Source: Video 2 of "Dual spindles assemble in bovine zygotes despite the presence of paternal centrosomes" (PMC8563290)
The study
The authors film and fix in vitro-fertilised bovine zygotes to learn how the mitotic spindle is built in the first division, when the two parental genomes start in two separate pronuclei and centrioles are inherited from the sperm.

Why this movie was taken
It is one of the live examples of spindle assembly, in a zygote whose pronuclei lie next to each other. No drug or perturbation is described. mRNA injected at the pronuclear stage expresses EB3-mEGFP2 (green, growing microtubule tips) and H2B-mCherry (magenta, chromatin). Single two-colour view, a 3D rendering of light-sheet stacks, one stack every 2.5 min. Recording starts 2.5 min before nuclear envelope breakdown, which is synchronous in the two pronuclei. The printed clock starts at 0 and reads 2 h 7 min 30 s at the end; playback is 30 frames/s, with many repeated frames. Scale bar 10 µm. Centrosomes have no marker of their own.

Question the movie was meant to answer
Where and when do microtubules gather relative to the parental chromosomes and centrosomes, and how is the spindle organised as mitosis proceeds?

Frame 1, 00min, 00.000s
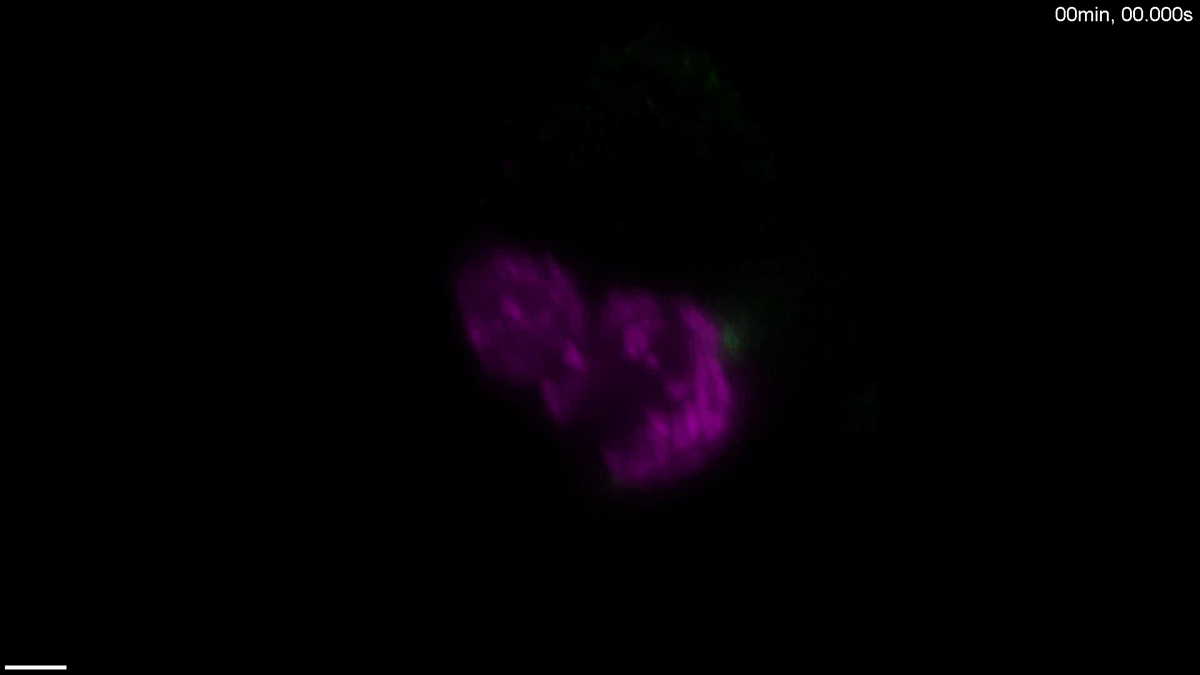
This is a one-cell bovine embryo about to enter its first mitosis, with the maternal and paternal genomes still enclosed in separate pronuclei. The sperm supplied the centrioles, which recruit egg material to form centrosomes. In many animal cells two centrosomes organise the spindle poles, while chromatin can also promote microtubule assembly; mouse zygotes, which lack centrioles, first build a spindle around each parental genome. The movie asks which sites gather microtubules here, and whether the two genomes are captured in one array or two. EB3 binds growing plus ends, so its signal reports active polymerisation rather than all microtubules.

The zygote is in late prophase, 2.5 min before envelope breakdown. H2B marks two adjoining but distinct pronuclei, each with chromatin condensed into threads and clumps, and one has much of its chromatin heaped along the side away from its partner. EB3 is sparse and shows no spindle. Its clearest focus sits just outside that chromatin-rich side, probably an aster at a centrosome, with a much fainter signal at the same pronucleus's lower edge that could be a second. The interiors lack EB3 signal, as expected while envelopes exclude tubulin. Neither pronucleus can be assigned to a parent.

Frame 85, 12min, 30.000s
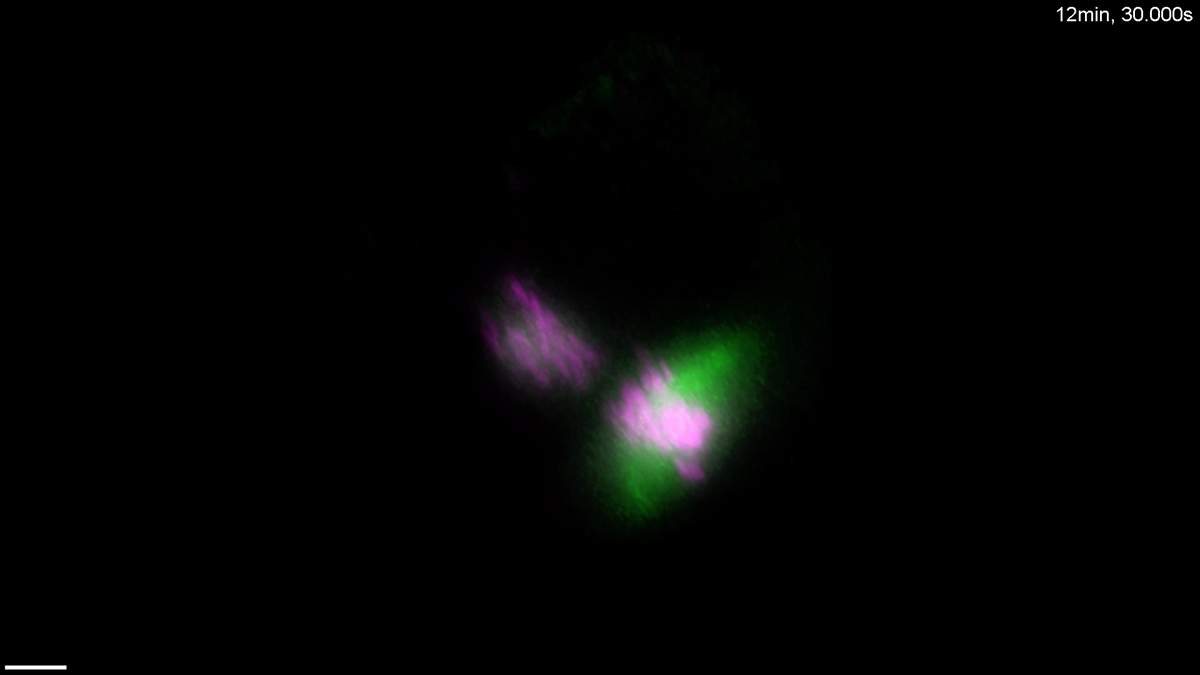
Both envelopes broke down together, and the zygote has now built a bipolar spindle around only one of its two genomes. At 2.5 min, faint EB3 entered both former pronuclei as tubulin and EB3 gained access. By 5 min, two foci flanked the chromatin of one pronucleus; the weak lower signal seen earlier thus marked a real second site. Both foci then grew into broad, converging arrays, while that genome drew inward to a compact mass between them. A small chromatin group near the pronuclear interface joined it by 10 min.

The poles probably hold the two centrosomes built around sperm material, with chromatin-driven nucleation and motors helping to fill and focus the array. The other genome also compacted, but without visible poles. Its diffuse EB3 fell by about half between 5 and 7.5 min, then returned to its earlier level by 12.5 min, now gathered on the chromosomes. The first fill was thus probably mostly free reporter that dispersed, and the later rise the start of local, chromatin-driven assembly, delayed perhaps by distance from the centrosomes. The genomes have not yet merged.

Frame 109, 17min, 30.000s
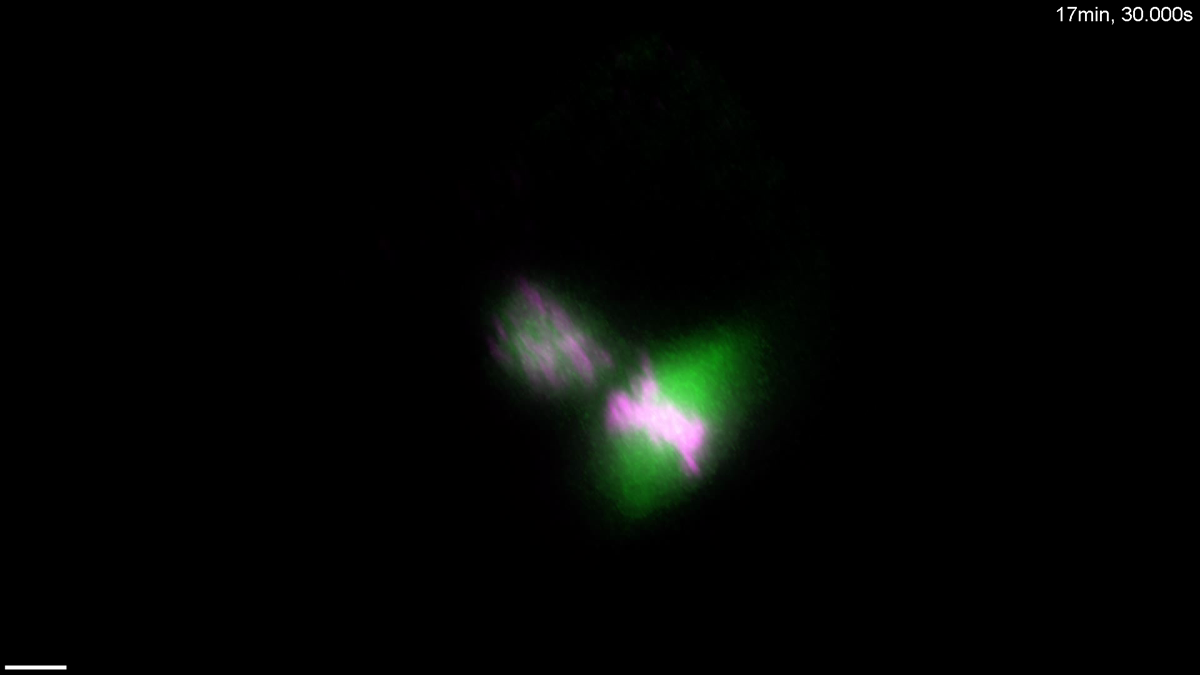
The zygote is aligning one parental genome on a metaphase-like plate while a second microtubule array builds up around the other. Between the two established poles, the rounded H2B mass flattens over 5 min into a band across the spindle axis. This suggests that its chromosomes are gaining attachments to both poles, with kinetochore motors and chromokinesins probably moving them to the middle. Alignment is incomplete, since some chromatin still projects toward one pole and from the plate's end.

Around the other genome, EB3 rises by about two thirds in 5 min and fills the spaces among the chromosomes, brightest in the cluster's interior. A dim gap still separates this signal from the main spindle, which favours local, chromatin-driven nucleation over simple spread from the neighbouring array, though invading microtubules could contribute. It has no clear focused poles, and its chromosomes have not formed a plate. This cluster shifts slightly toward the plate, perhaps drawn by microtubules bridging the interface, but the genomes remain distinct.

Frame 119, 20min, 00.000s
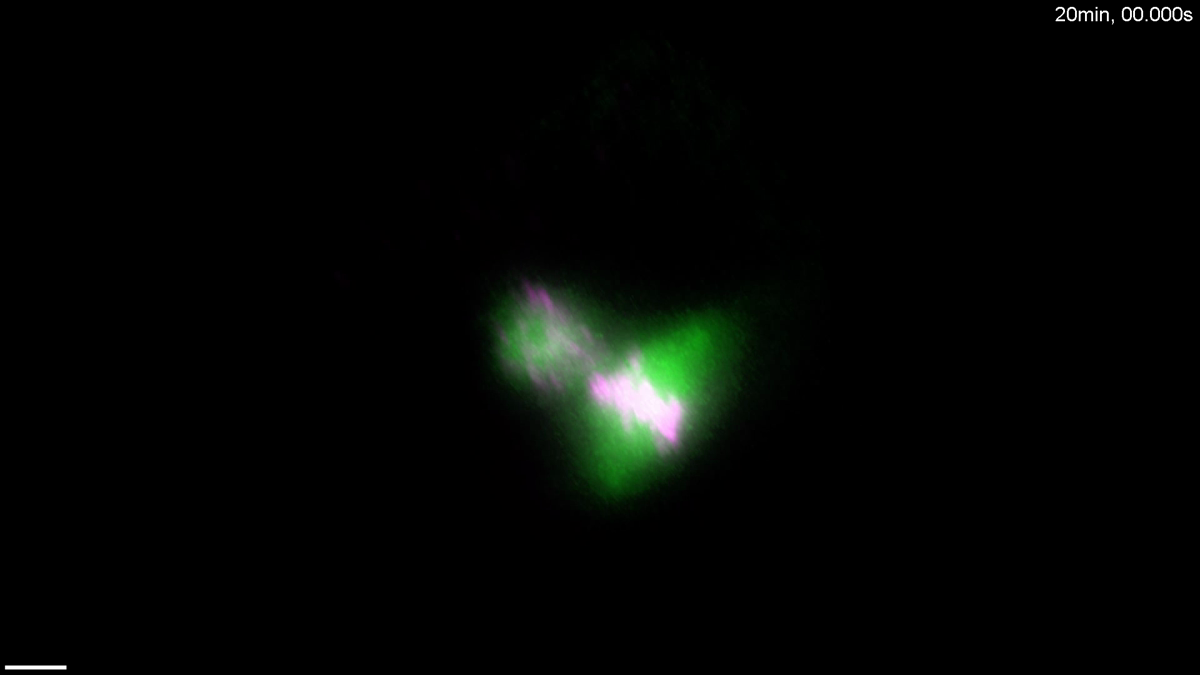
The two microtubule arrays are beginning to join, bringing the parental genomes together. The established spindle moves about 4 µm toward the other genome in 2.5 min, with its plate and both poles travelling together, while the far side of that genome hardly shifts. EB3 now fills much of the former gap, and chromatin strands from the second genome reach close to the near end of the plate. Antiparallel microtubules bridging the two arrays, drawn together by dynein or other motors, could produce this approach, though cytoplasmic forces on the asters could also move the spindle.

EB3 also rises by 30–40% throughout the second array, including the side farthest from the plate, which supports local assembly more than invasion alone; the largest gain is at the interface, where the arrays meet. Its chromosomes remain spread, with several at its margins and no clear poles. Meanwhile, the first genome's plate tightens as its protruding chromatin shortens, suggesting continued alignment. The genomes are almost touching but still distinguishable.

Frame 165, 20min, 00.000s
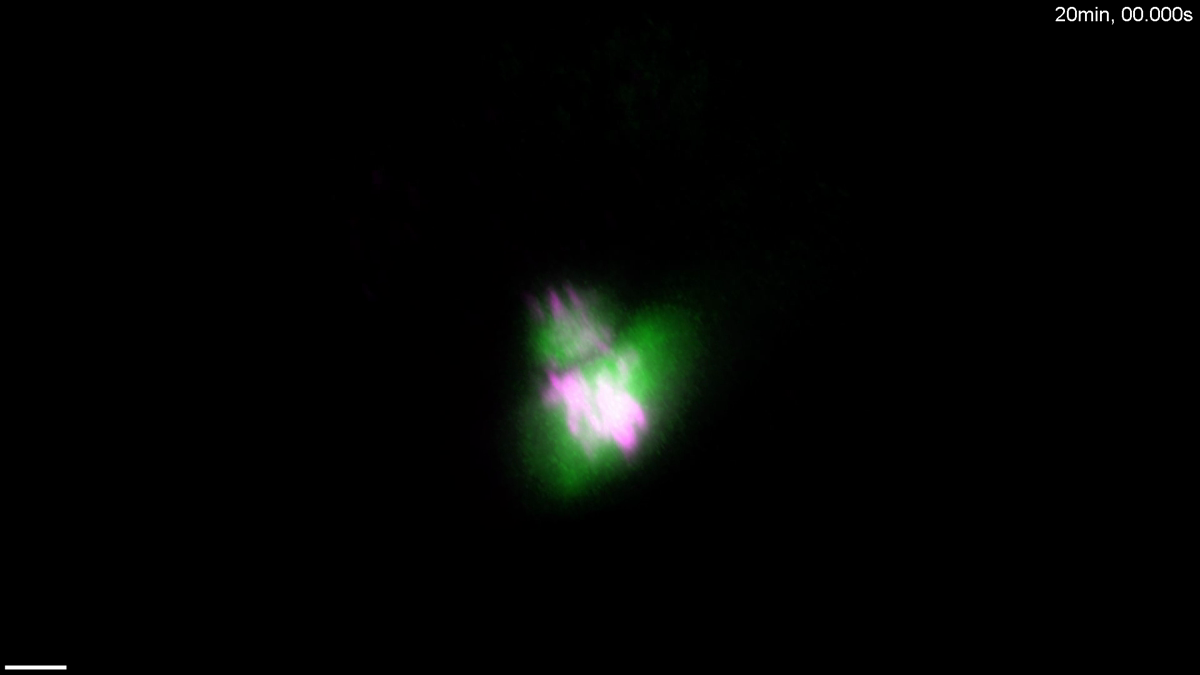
The zygote has not advanced: the clock stays at 20 min while the rendered volume is turned, so the genomes' apparent closing together and the plate's widening are changes of viewpoint, not chromosome movements.

Seen more obliquely, the first genome's plate is a broad layer of chromosomes rather than a narrow bar, with a paler cleft between two H2B-rich parts. This could reflect a ring-like arrangement around central spindle microtubules, as described in prometaphase of other cells, but one angle cannot establish that. EB3 still marks two broad poles on either side of this plate.

The second genome sits beside the plate's near edge as a loose cluster with EB3 among its chromosomes and no clear poles of its own. Its chromosomes look like parallel strands, but the plate is streaked in the same direction, so optical stretching rather than spindle alignment probably explains this. A narrow dim slit separates much of its chromatin from the plate, while a few strands approach it at one side. The arrays are thus in close contact, but the parental genomes are still spatially distinct and unequally organised.

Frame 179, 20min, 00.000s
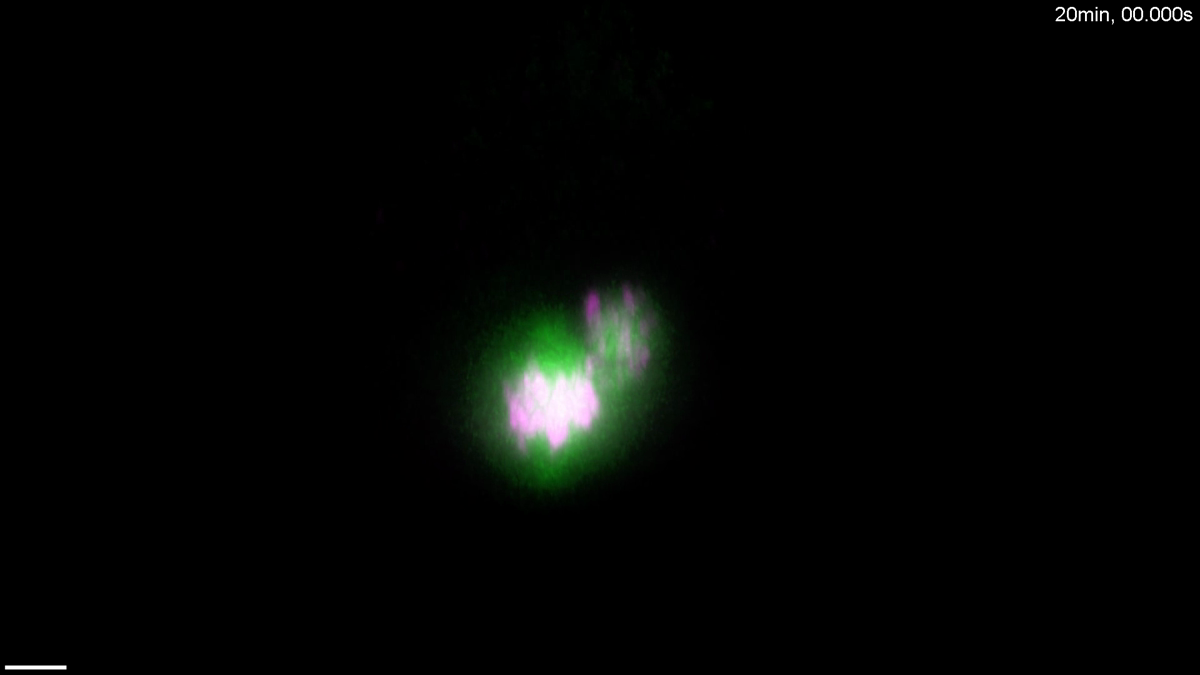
The zygote is still at 20 min. The volume is only being turned further, so the second genome's apparent swing around the plate is not movement.

In this projection the second genome lies diagonally off one end of the first genome's plate. H2B signal nearly bridges them at one corner, and EB3 is continuous there, while a dim notch separates the second genome from the nearer pole. The spindle is seen partly along its axis here, so this view cannot tell whether the second genome sits beside one half-spindle or at the equator. It does show that the arrays meet over a limited area rather than along their whole length. EB3 still fills the second array diffusely without a distinct pole, so it probably depends on chromatin-driven assembly.

The plate now looks continuous, which gives no added support to the ring-like arrangement suggested earlier. The streaks in both genomes still share one direction and turn together with the volume, which strengthens the case that they are optical.

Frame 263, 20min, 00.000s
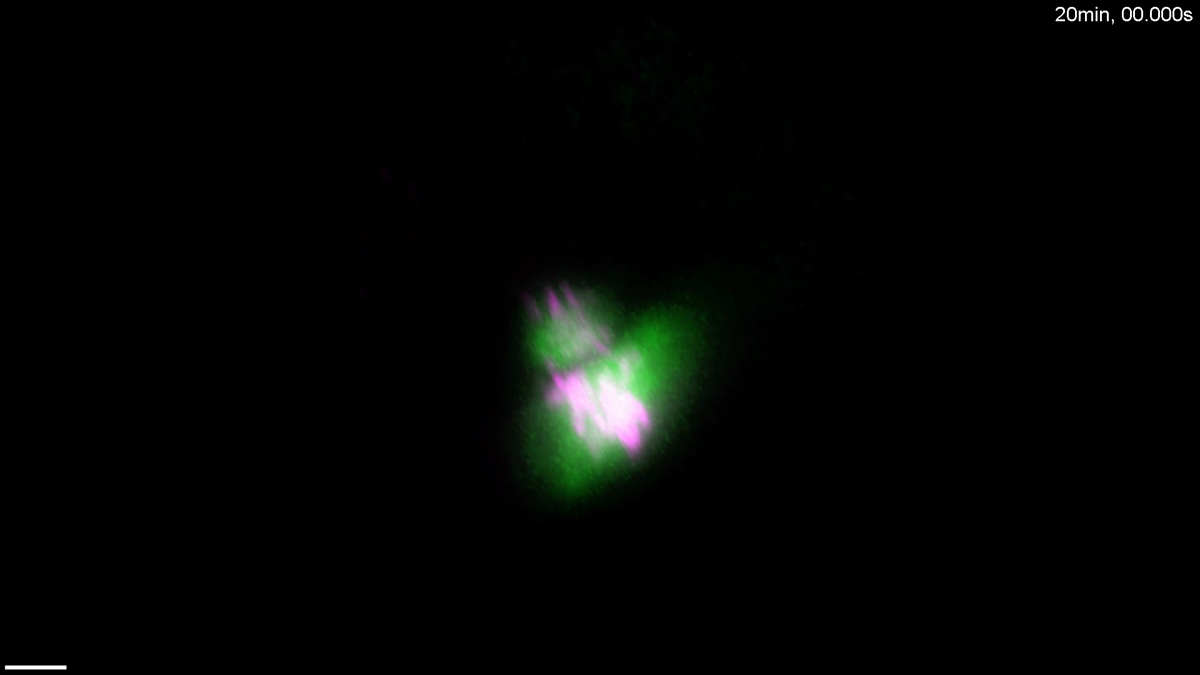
The zygote is still paused at 20 min while the volume is turned one way and back, so no chromosome or microtubule has moved.

With the first genome's plate edge-on, the second genome lies almost in line with the plate's end and about equally far from both poles. The arrays therefore meet near the spindle equator. EB3 narrows to a bridge at this end of the plate, about three quarters as bright as the second array itself, and a few chromatin strands from the second genome reach toward it. Microtubules probably already connect the two arrays, although blur from both sides adds to this signal. The second array still has no pole of its own. If this geometry holds, its chromosomes could enter at the spindle equator and be captured from both existing poles, although nothing here shows such attachments yet.

In the final oblique view, the pale cleft in the plate returns. It recurs at a similar angle to before, so a ring-like arrangement remains possible, but this is not independent evidence for one.

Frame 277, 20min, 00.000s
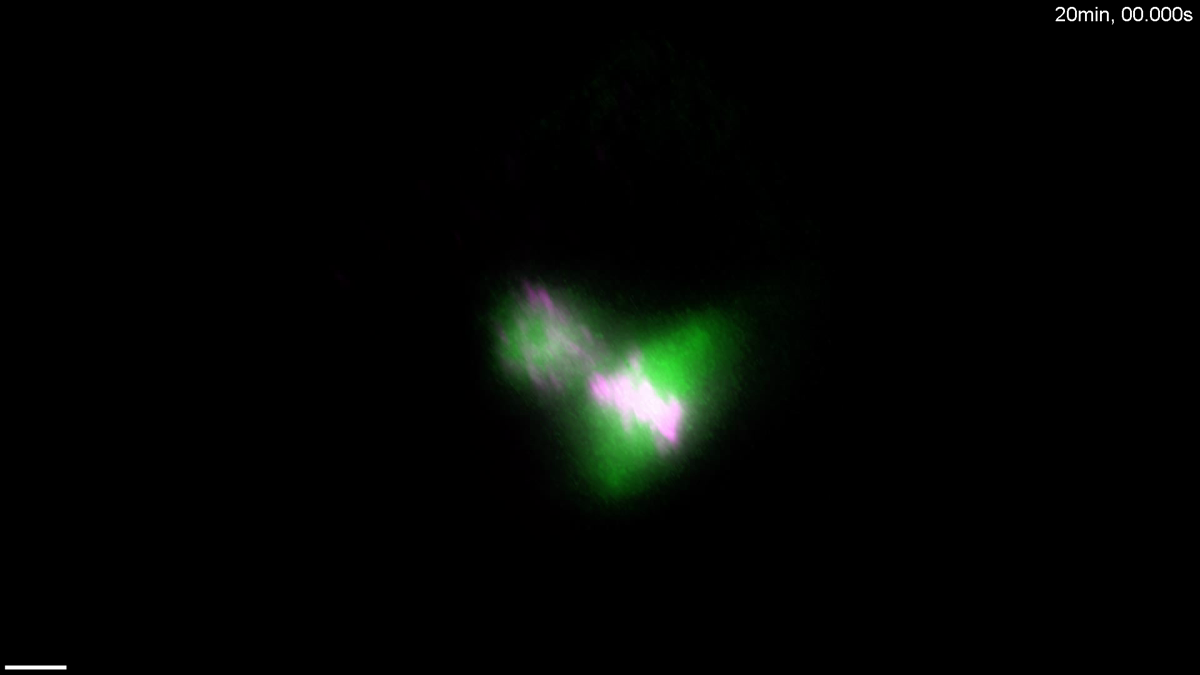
The zygote is still at 20 min. The volume turns back until the first genome's plate is edge-on again, so the apparent parting of the two genomes is not a retreat of chromosomes.

The returning view again shows the second genome off the end of the plate, between the directions of the two poles and joined to the spindle by a narrow neck of EB3 and a few chromatin strands. In that genome, H2B lies mostly toward the edges, with EB3 among and inside the chromosomes and no focused pole. Microtubules growing inside a chromosome cluster fit chromatin-driven assembly, as proposed earlier, although microtubules entering through the neck could add to them. The two established poles, probably centrosomal, hold the clearest EB3 away from chromatin. Other work reports that bovine zygotes form a spindle around each parental genome, and that the two align and fuse in early metaphase (PMC9528162). The second array could be such a spindle at an early stage or with broad, unfocused ends, but no axis can be read from it here, and it is clearly not yet equivalent to the first.

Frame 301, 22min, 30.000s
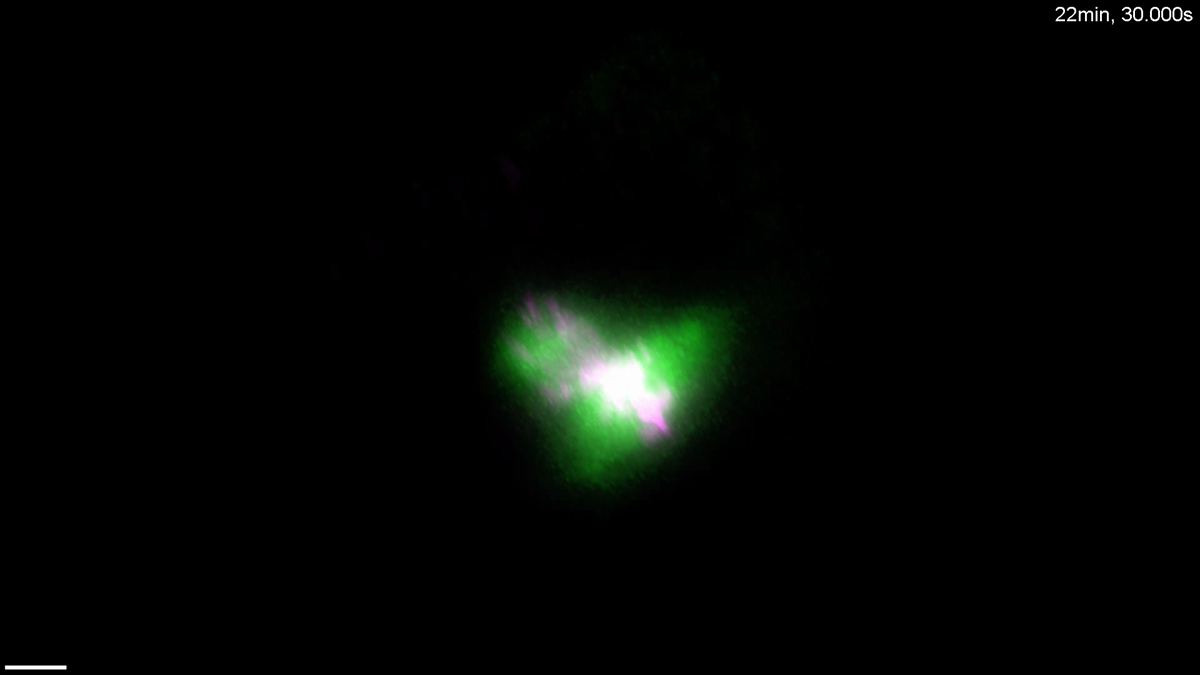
The two arrays are fusing: the narrow neck between them has become a broad bridge of EB3 continuous with both half-spindles, leaving one three-cornered array with two poles and the second genome at the third corner. Microtubules from both arrays probably now overlap there, letting dynein or other motors pull them together.

The spindle no longer moves as one piece. The plate shifts another 3–4 µm toward the second genome and one pole swings about 5 µm the same way, while the other pole moves only about 1 µm. The second genome's outer chromatin moves in by about 1.5 µm. The first half-spindle may be pulled more strongly by the bridge, or its pole may be held less firmly. The second genome's inner chromatin now meets the plate's near end, while its other chromosomes fan outward. This supports entry at the equator, although attachments to the poles remain unseen. The bright H2B area of the plate grows by about a quarter, as expected if chromosomes are joining it.

EB3 also strengthens at the second array's outer side, consistent with continued local assembly, yet no third focused pole appears. The arrays are merging before the genomes have fully mixed.

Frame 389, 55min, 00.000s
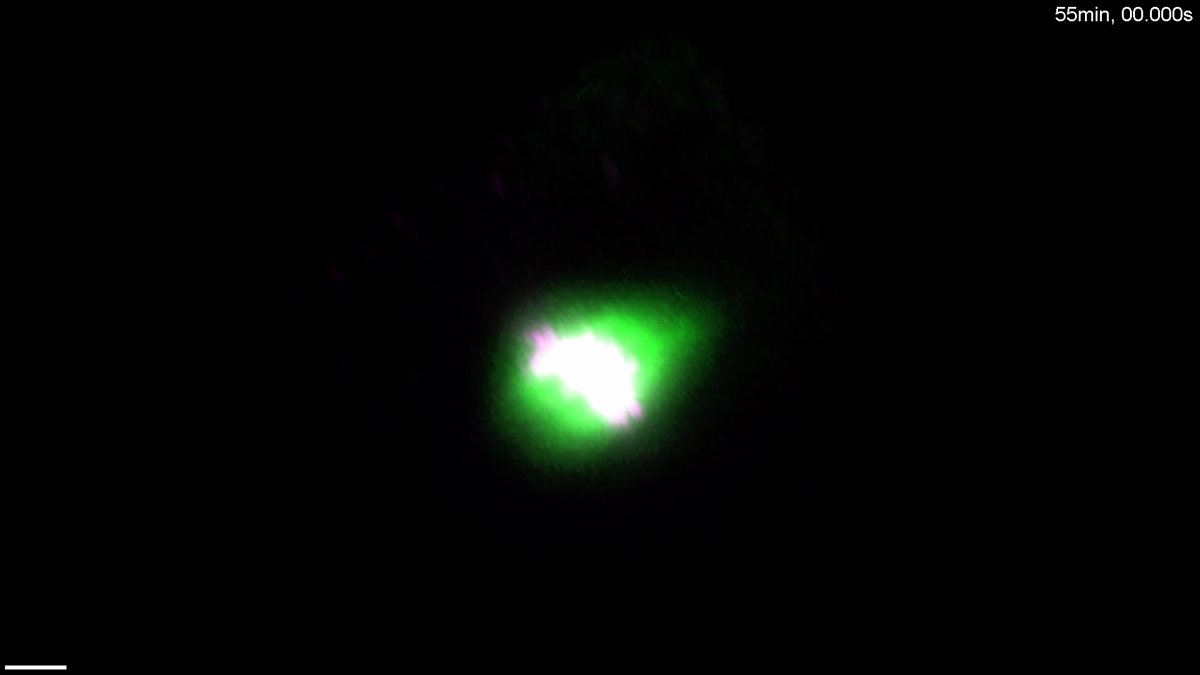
The zygote has merged both genomes into one bipolar spindle and now holds their chromosomes on a common metaphase-like plate. Most of the joining occurs by 30 min: the second genome's outer chromosomes draw inward, and the pole that was already moving swings closer to the third corner of EB3 until the two form one broad end. The opposite, tapered pole stays more nearly in place. Pale chromatin still extends into both half-spindles at 30 min. It persists longest in the tapered one, to 40 min, and joins the plate by about 42.5 min, so late chromosomes are probably gaining attachments to both poles and congressing.

From 40 to 52.5 min the plate turns by about 15–20° in this view, then changes little. It stays broad and uneven, with chromatin protruding at its ends, and no sister sets separate. Unfinished attachments may be keeping the spindle checkpoint active. The unequal poles could reflect the merger itself or unequal centrosomes; in fixed bovine zygotes the two poles differ in structure (PMC10177215). EB3 also brightens, through more polymerisation or accumulating reporter. Saturation and shared H2B labelling hide whether the genomes have mixed within the plate.

